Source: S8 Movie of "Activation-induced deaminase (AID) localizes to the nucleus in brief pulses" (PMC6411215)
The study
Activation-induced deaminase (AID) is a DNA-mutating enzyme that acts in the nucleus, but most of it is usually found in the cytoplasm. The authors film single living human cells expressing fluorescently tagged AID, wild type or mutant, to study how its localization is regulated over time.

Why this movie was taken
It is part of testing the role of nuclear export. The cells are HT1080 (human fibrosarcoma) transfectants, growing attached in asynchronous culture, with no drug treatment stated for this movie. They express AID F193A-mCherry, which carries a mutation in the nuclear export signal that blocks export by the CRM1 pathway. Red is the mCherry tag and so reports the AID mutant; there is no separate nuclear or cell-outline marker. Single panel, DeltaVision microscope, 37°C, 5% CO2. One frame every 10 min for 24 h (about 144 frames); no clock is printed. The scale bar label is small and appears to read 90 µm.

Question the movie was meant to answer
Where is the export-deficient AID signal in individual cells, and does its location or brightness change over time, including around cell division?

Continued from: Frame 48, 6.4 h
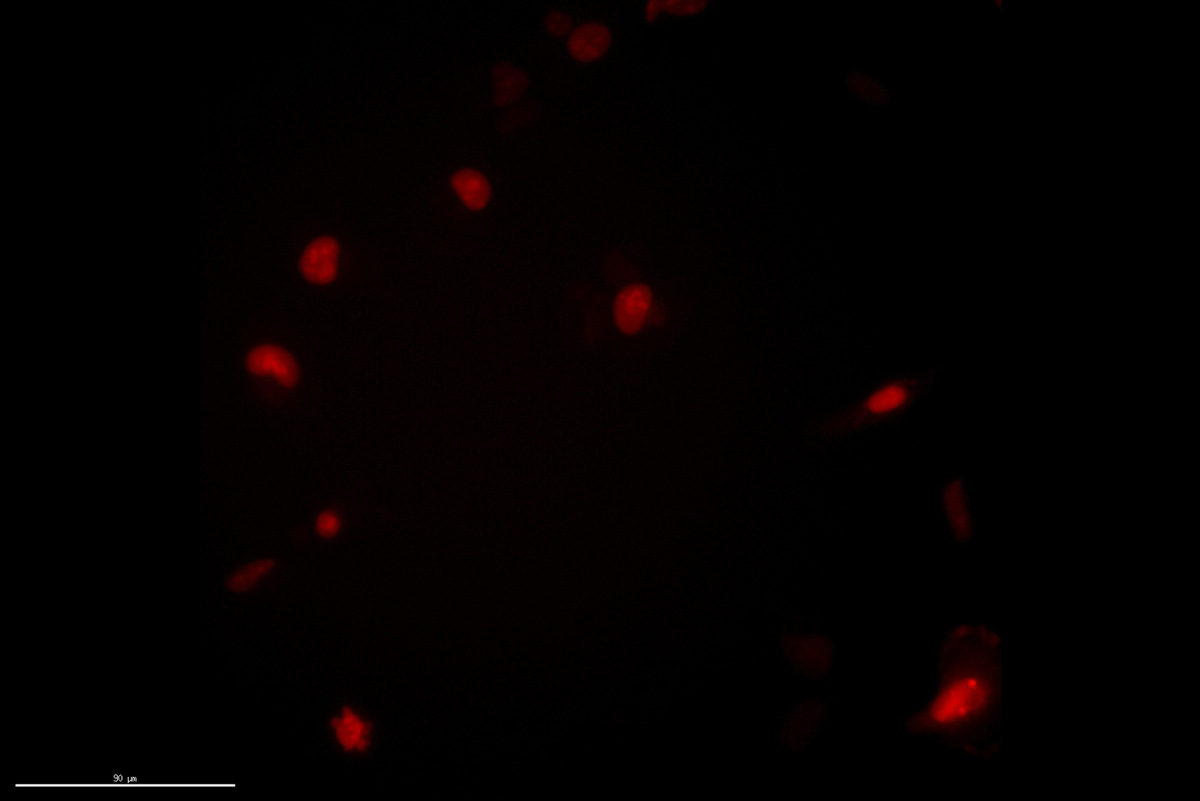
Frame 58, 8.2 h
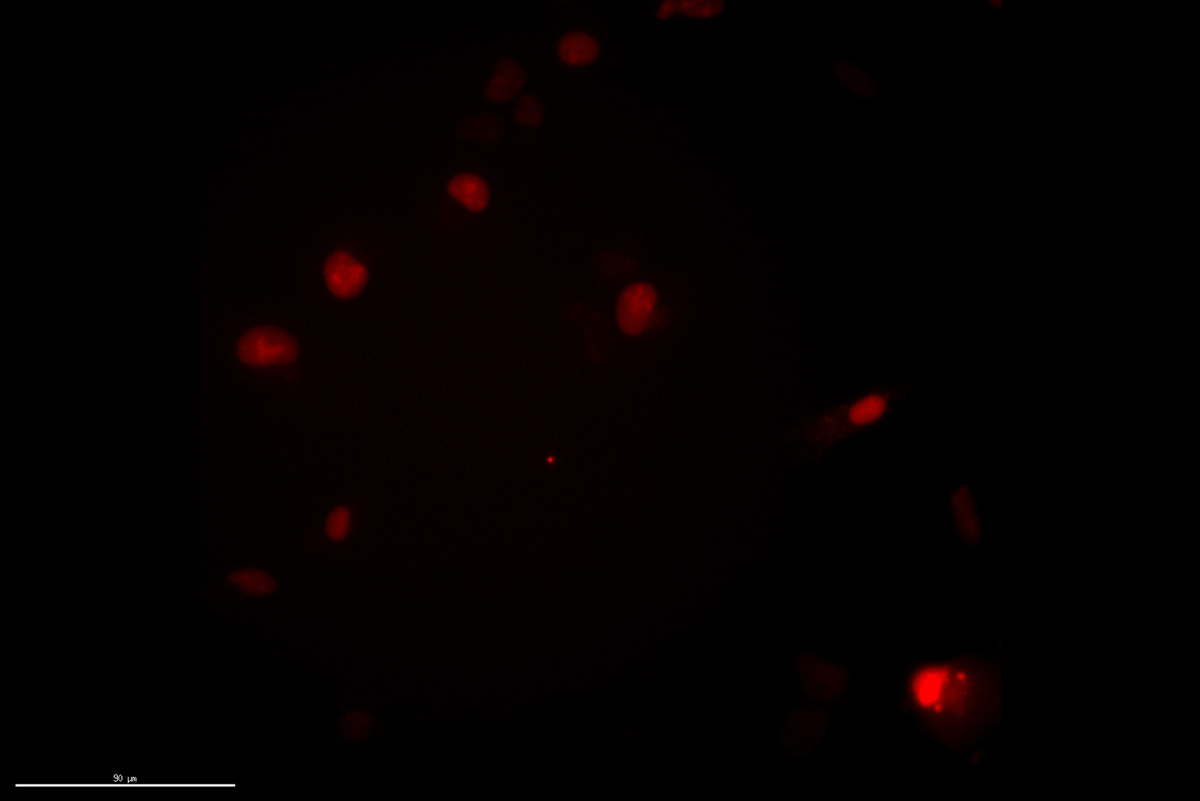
The strongly expressing lower-edge cell dies, apparently by membrane rupture. It blebs, draws its blebs into smooth lobes by 6.7 h and swells into one round, AID-filled sphere at 7.1 h. By 7.3 h, one frame later, about 84% of its AID signal has gone, leaving a faint, round remnant on the same spot, unchanged to 8.2 h. Sudden release of soluble AID fits; detachment fits less well, because the remnant sits where the sphere was. Mitotic mixing would keep the AID, and nuclear degradation is unlikely to be so sudden in one cell.

The bright cell with perinuclear bodies gradually takes AID back: the nuclear share climbs from under half at 6.4 h to about 0.6 at 7.5 h. It then drops again to about 0.44 at 7.6 h, as the cell reshapes, and is half recovered by 8.2 h. Repeated leakage and re-import would fit, though shape change contributes.

Both daughters keep AID nuclear about three hours after nuclear re-formation. The compact one elongates and dims toward its sister, favouring different spreading over unequal inheritance. The bean-shaped outer nucleus reopens into an oval without AID dispersing.

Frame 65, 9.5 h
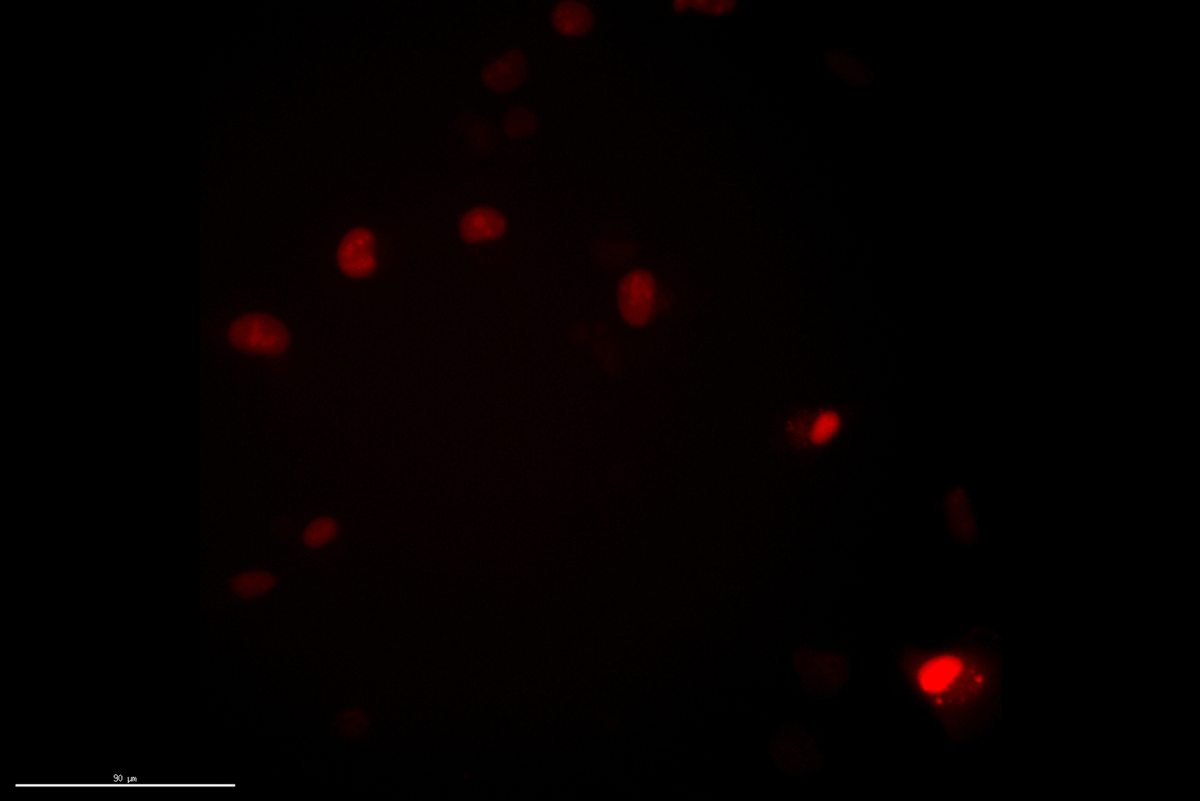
AID F193A-mCherry remains mainly nuclear, with no division visible, so blocked export still sets its location between mitoses. The clearest change is in the bright cell with perinuclear bodies: its blunt, indented nucleus becomes a smooth, larger oval by 9.3-9.5 h, while its faint cytoplasm is drawn into a triangle. The whole cell's AID rises by about 15% while the nuclear share edges up, so newly made protein is accumulating as well as being imported; saturation makes the rise a minimum. The bodies persist outside the nucleus.

The migrating cell contracts: its nucleus moves about 20 µm toward the broad, AID-containing end, which hardly advances, so the gap shortens. Actomyosin pulling is a likely cause. That cytoplasm looks slightly brighter, probably from being gathered up rather than from AID leaving the nucleus.

The daughters now match closely in brightness and drift back to about 35 µm apart, supporting equal inheritance. A clefted upper nucleus keeps its AID, and the lower-edge remnant stays faint, with no recovery.

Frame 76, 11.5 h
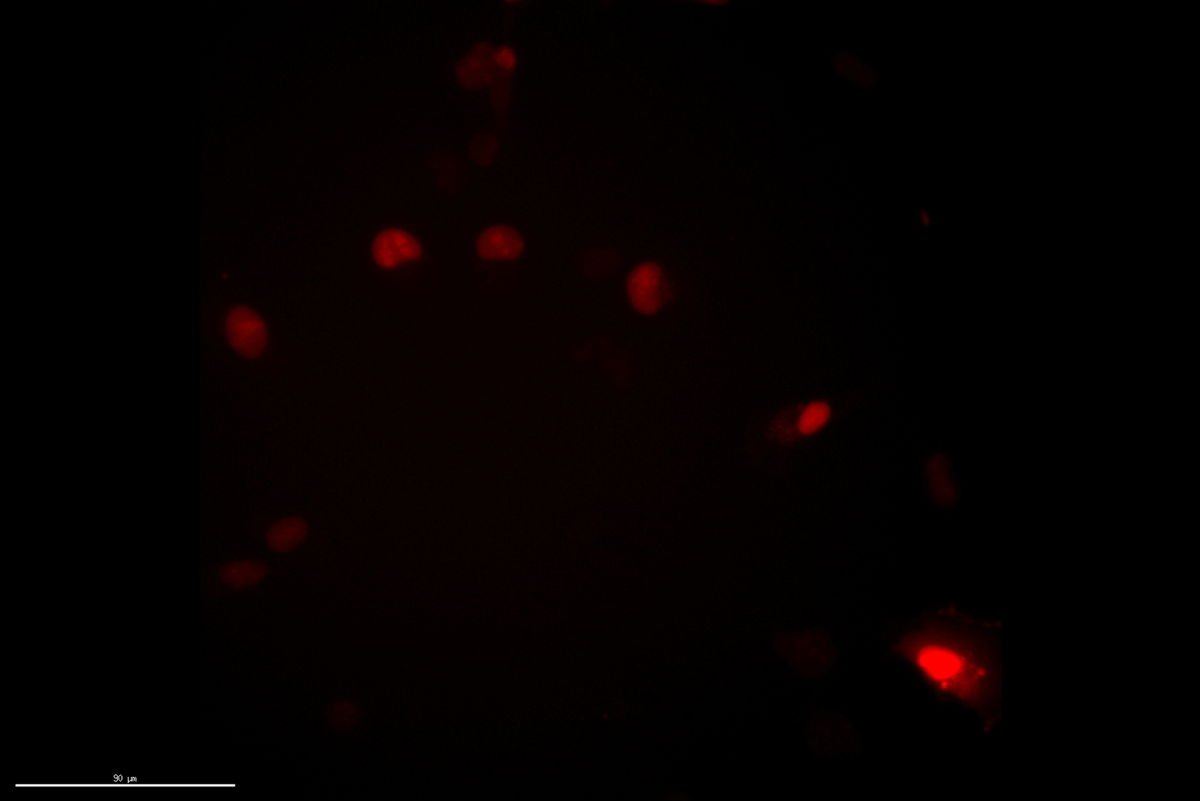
AID F193A-mCherry escapes another nucleus through mitosis, this time in the uppermost cell. Its nucleus is crisp at 10.2 h, but by 10.4 h AID fills a broader, dimmer cell that stays rounded and diffuse until 11.1 h. At 11.3 h the signal is drawn into a long, thin, evenly filled column, and by 11.5 h it has gathered into a small, bright nucleus with AID-filled processes on both sides. This is envelope breakdown, division and rapid recapture rather than a nucleus squeezed during migration; the sister would lie at the edge of the field.

The bright cell with perinuclear bodies spreads a sheet from about 9.8 h, and bright patches line its margin by 11.5 h, probably ruffles. Its nuclear share slips only from about 0.60 to 0.54 while its total AID keeps rising, so this is much milder than the loss near 6.4 h; new protein arriving faster than import, or shape change, would explain it.

The daughters from the earlier division approach to about 25 µm and keep AID nuclear over six hours after division. The clefted nucleus also retains AID.

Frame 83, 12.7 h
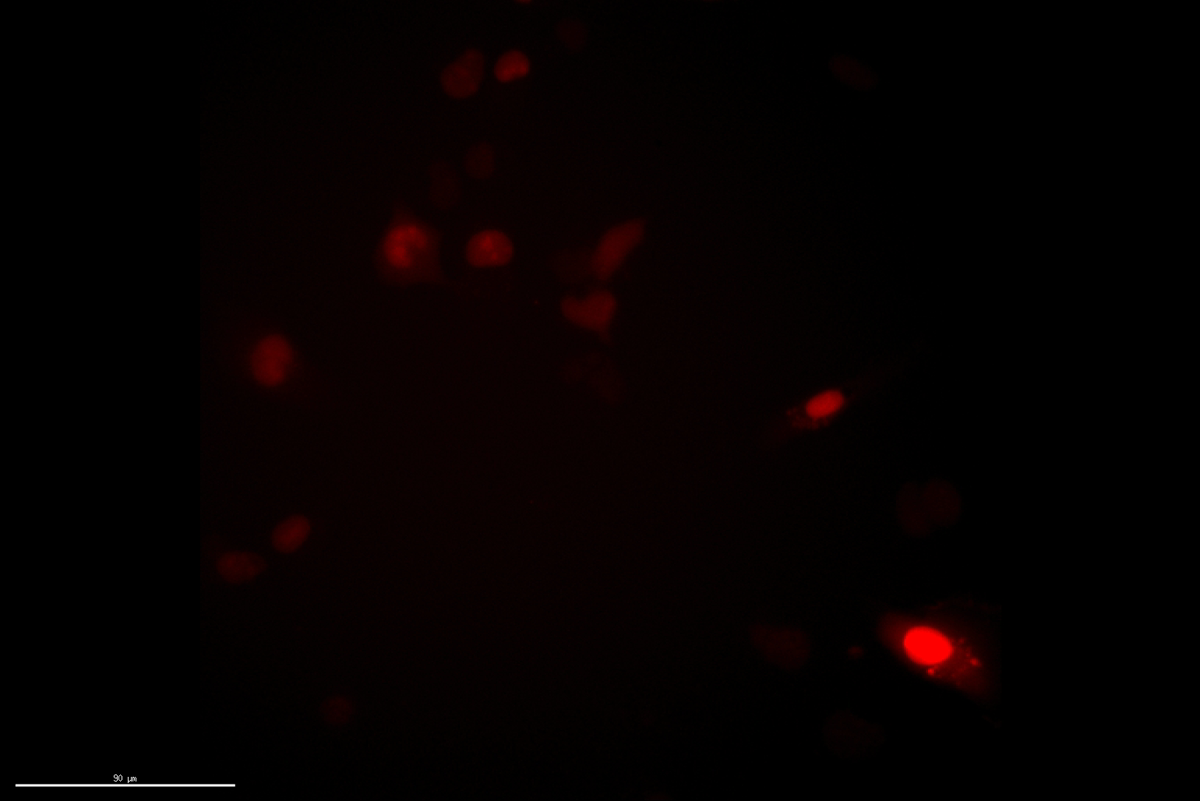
Mitosis again releases AID F193A-mCherry from the nucleus, this time in a clearly visible cell, the one at the end of the upper arc nearest the migrating cell. Its nuclear edge is intact at 11.8 h, but by 12.0 h AID fills a broad, angular cell, as expected once the envelope breaks down. The cell rounds up by 12.4 h and splits into two daughters by 12.7 h. Both are still filled diffusely with AID, so re-import has not visibly begun.

The dim cell between the migrating cell and the brightest one also opens its envelope: its bar-shaped nucleus gives way by 11.8 h to a fainter, rounded, evenly filled body. It then throws out lobes, at 12.2 h and again at 12.7 h, the first withdrawn by 12.4 h, so these look like blebs of a mitotic cell rather than daughters. The clefted nucleus rounds, then gains a cytoplasmic halo at 12.7 h, perhaps starting envelope breakdown.

At the upper edge the newly divided pair now shows two bright nuclei, one just inside the field border, confirming that division. Non-dividing cells keep AID nuclear, including the brightest, whose nucleus is again a crisp oval.

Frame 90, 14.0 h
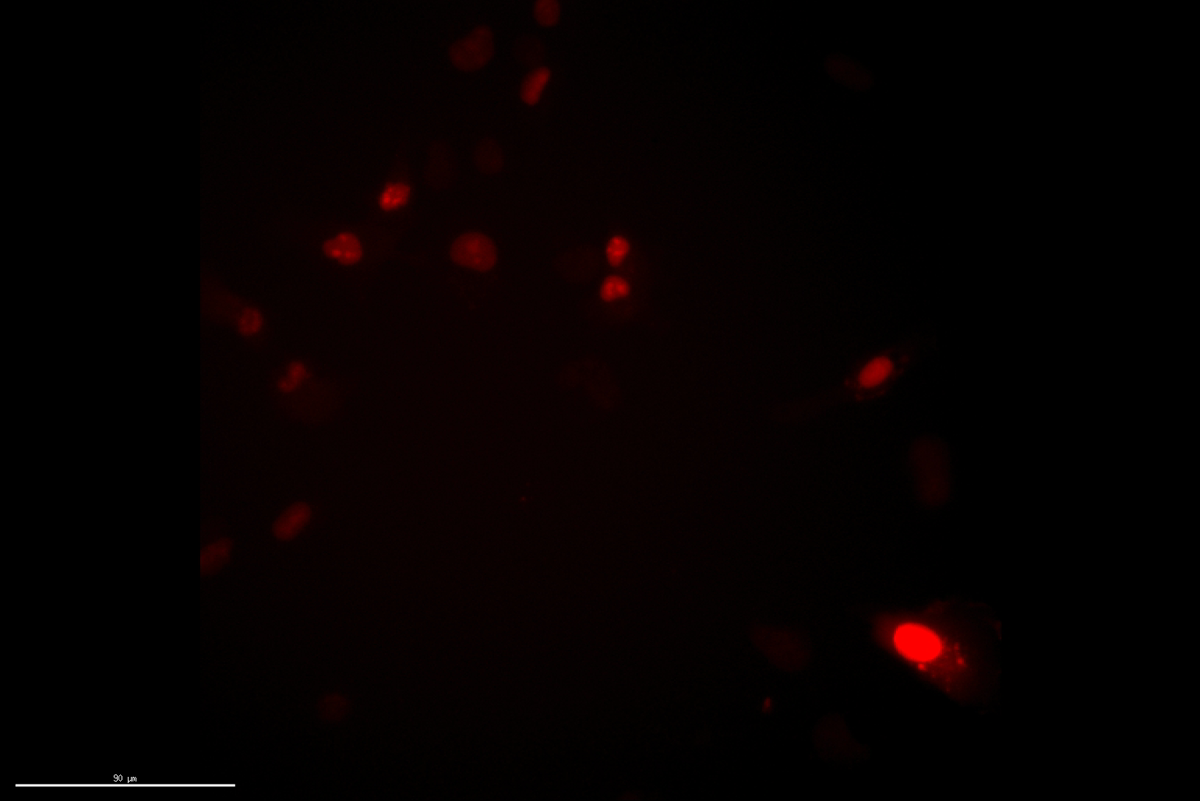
AID F193A-mCherry goes through its mitotic cycle of release and recapture in three cells. The clefted cell's halo did herald envelope breakdown: by 12.9 h AID fills a smooth, rounded cell, by 13.5 h two daughters share it, and by 13.8 h it is concentrated in two compact nuclei. The oval-nucleus cell at the outer edge of the group also opens by 12.9 h, splits by 13.6 h, and has small nuclei by 14.0 h, with some AID still diffuse. The pair that divided by 12.7 h begins concentrating AID at 13.1 h and is clearly nuclear by 13.5 h.

Recapture therefore appears within roughly 20–40 minutes of separation, consistent with import into re-formed envelopes that CRM1 cannot reverse. The new nuclei are patchy, probably because AID avoids or enriches in chromatin or nucleolar regions.

The dim cell near the migrating one does not follow them. It stays rounded and evenly filled, with no nuclear edge, and only begins to lengthen at 14.0 h, about 2.2 h after its envelope opened; its neighbours took about 0.7 h from opening to splitting. This is a prolonged mitosis, perhaps held by the spindle checkpoint. Non-dividing cells keep AID nuclear.

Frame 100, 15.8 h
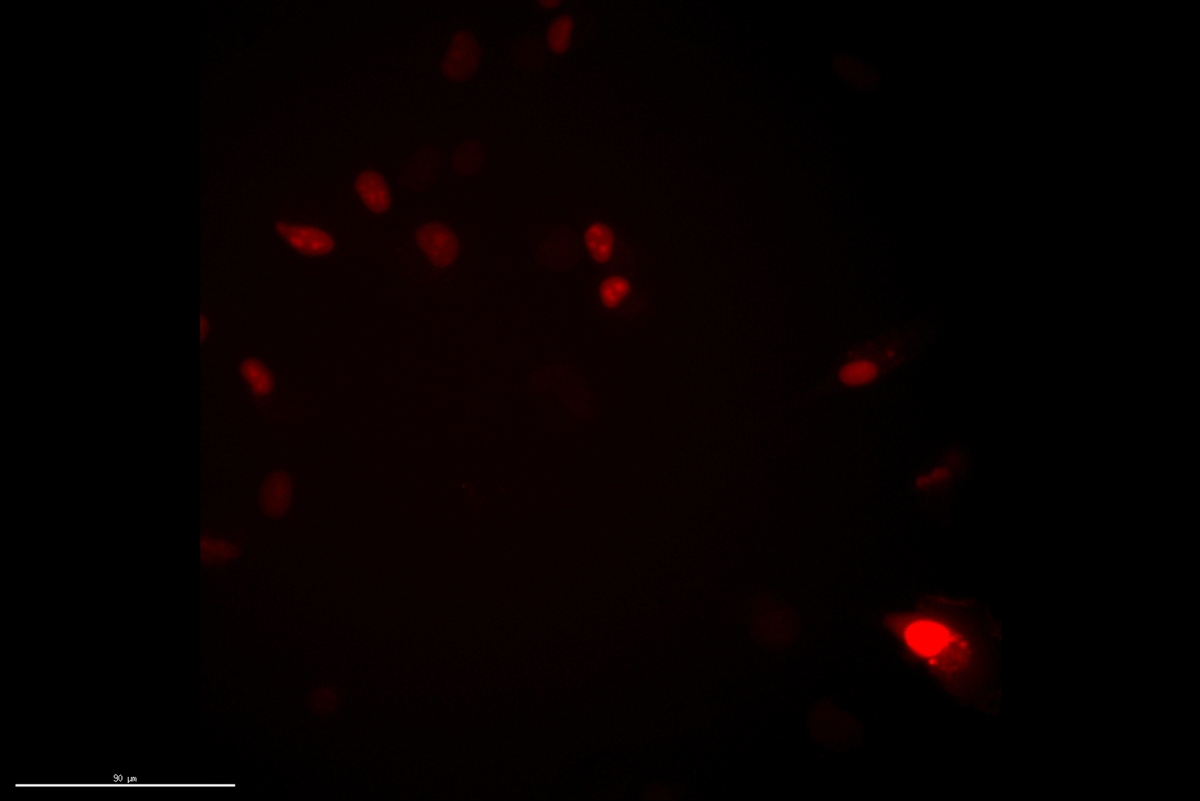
AID F193A-mCherry briefly escapes one nucleus without mitosis, the clearest candidate yet for envelope rupture and repair. In the outer daughter of the clefted cell, about an hour after division, the nucleus becomes pointed at 14.4 h. By 14.5 h it is dim and AID fills the surrounding cytoplasm, and by 14.9 h AID is back in a single elongated nucleus. The cell neither rounds nor divides and its sister stays sharply nuclear, so mitosis or a field-wide focus shift fits poorly. Squeezing of a freshly assembled envelope may have opened it, followed by sealing and re-import within about 20 minutes.

The outer-edge daughters clear most remaining cytoplasmic AID by about 14.9 h. New nuclei smooth and most enlarge, retaining bright internal patches that may be nucleoli.

The dim cell beside the migrating one leaves its long mitosis abnormally. At 14.2 h it splits unevenly, and at 14.4 h AID gathers into a crescent in one part only. That edge blurs and re-forms several times, and by 15.8 h a bright, dumbbell-shaped band lies against a round body still diffusely filled. One side has apparently rebuilt a misshapen nucleus while the other has not.

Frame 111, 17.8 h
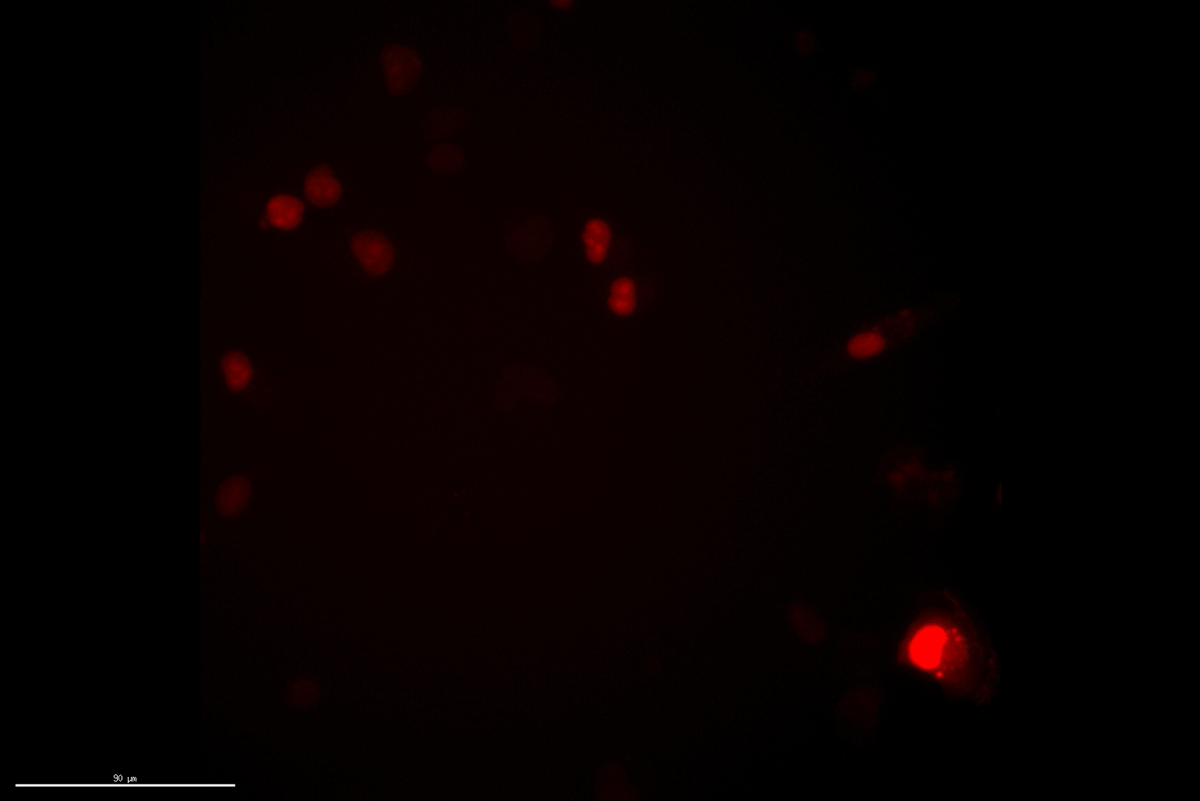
AID F193A-mCherry is distributed through an abnormal division in the dim cell beside the migrating one. Its round, diffusely filled part moves off from the bright band at 16.2 h, and by 16.5–16.9 h AID in it gathers into several small lobes, as if scattered chromosomes each rebuilt an envelope. At 17.3 h the partner's lobed nucleus suddenly dims and AID fills a polygonal cell about 23 µm wide, then returns to the lobes by 17.5 h, a likely rupture and repair; haze reappears by 17.8 h. From other work, micronuclei often lose envelope integrity [PMC8605325].

Two very dim cells divide normally. The one beside the brightest cell loses its nuclear edge at 16.0 h, rounds up, splits by 16.7 h and has two small nuclei by 17.1–17.3 h. The one at the upper edge, on the migrating cell's side, disperses at 16.9 h, splits by 17.5 h and is compactly nuclear by 17.8 h.

In the upper group, the pointed nucleus rounds by 16.5 h without another visible leak. The brightest cell keeps AID nuclear as it spreads a ruffled sheet; its nucleus becomes blunt, then indented toward the perinuclear bodies.

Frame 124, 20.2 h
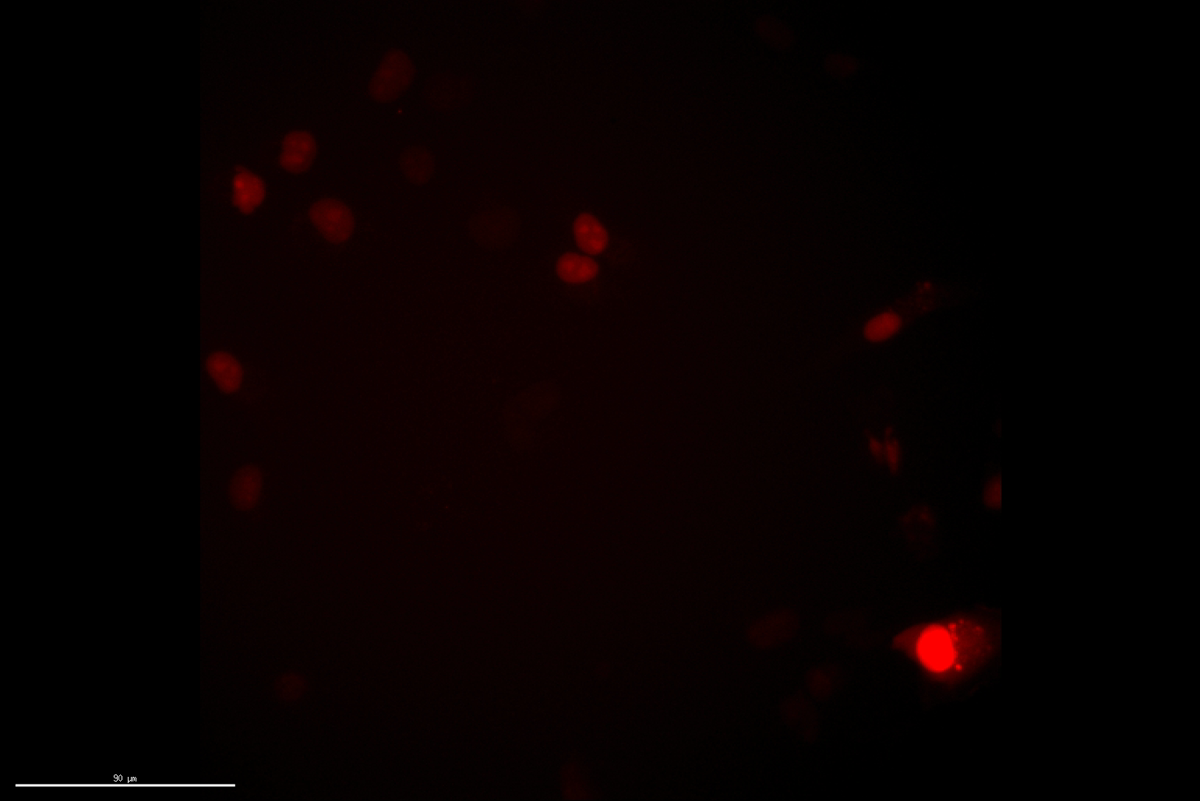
The dim cell beside the migrating one now looks like the product of a faulty mitosis. AID F193A-mCherry is again hazy around its two lobed clusters at 18.0 h, as if an envelope leaked, and clears again by 18.5 h as they press together. They then move apart as intact units from about 15 to over 30 µm by 20.2 h. Separate travel suggests two daughter cells, each with a multilobed or fragmented nucleus that still holds AID, and makes breakup of a single dying cell less likely.

A very dim cell below the brightest one divides: its nuclear edge dissolves at 18.2 h, AID fills a rounded cell by 18.5–18.9 h, two parts separate at 19.1 h, and two small nuclei hold AID by 19.5 h. The upper-edge pair seen at 17.8 h enlarges into two faint ovals, as daughter nuclei expand while keeping AID.

Between mitoses, blocked export still leaves AID nuclear. One paired set of nuclei closes from about 25 to 15 µm without leaking. The brightest nucleus loses its indentation and becomes oval while the perinuclear bodies remain, so their presence alone does not explain the dent.

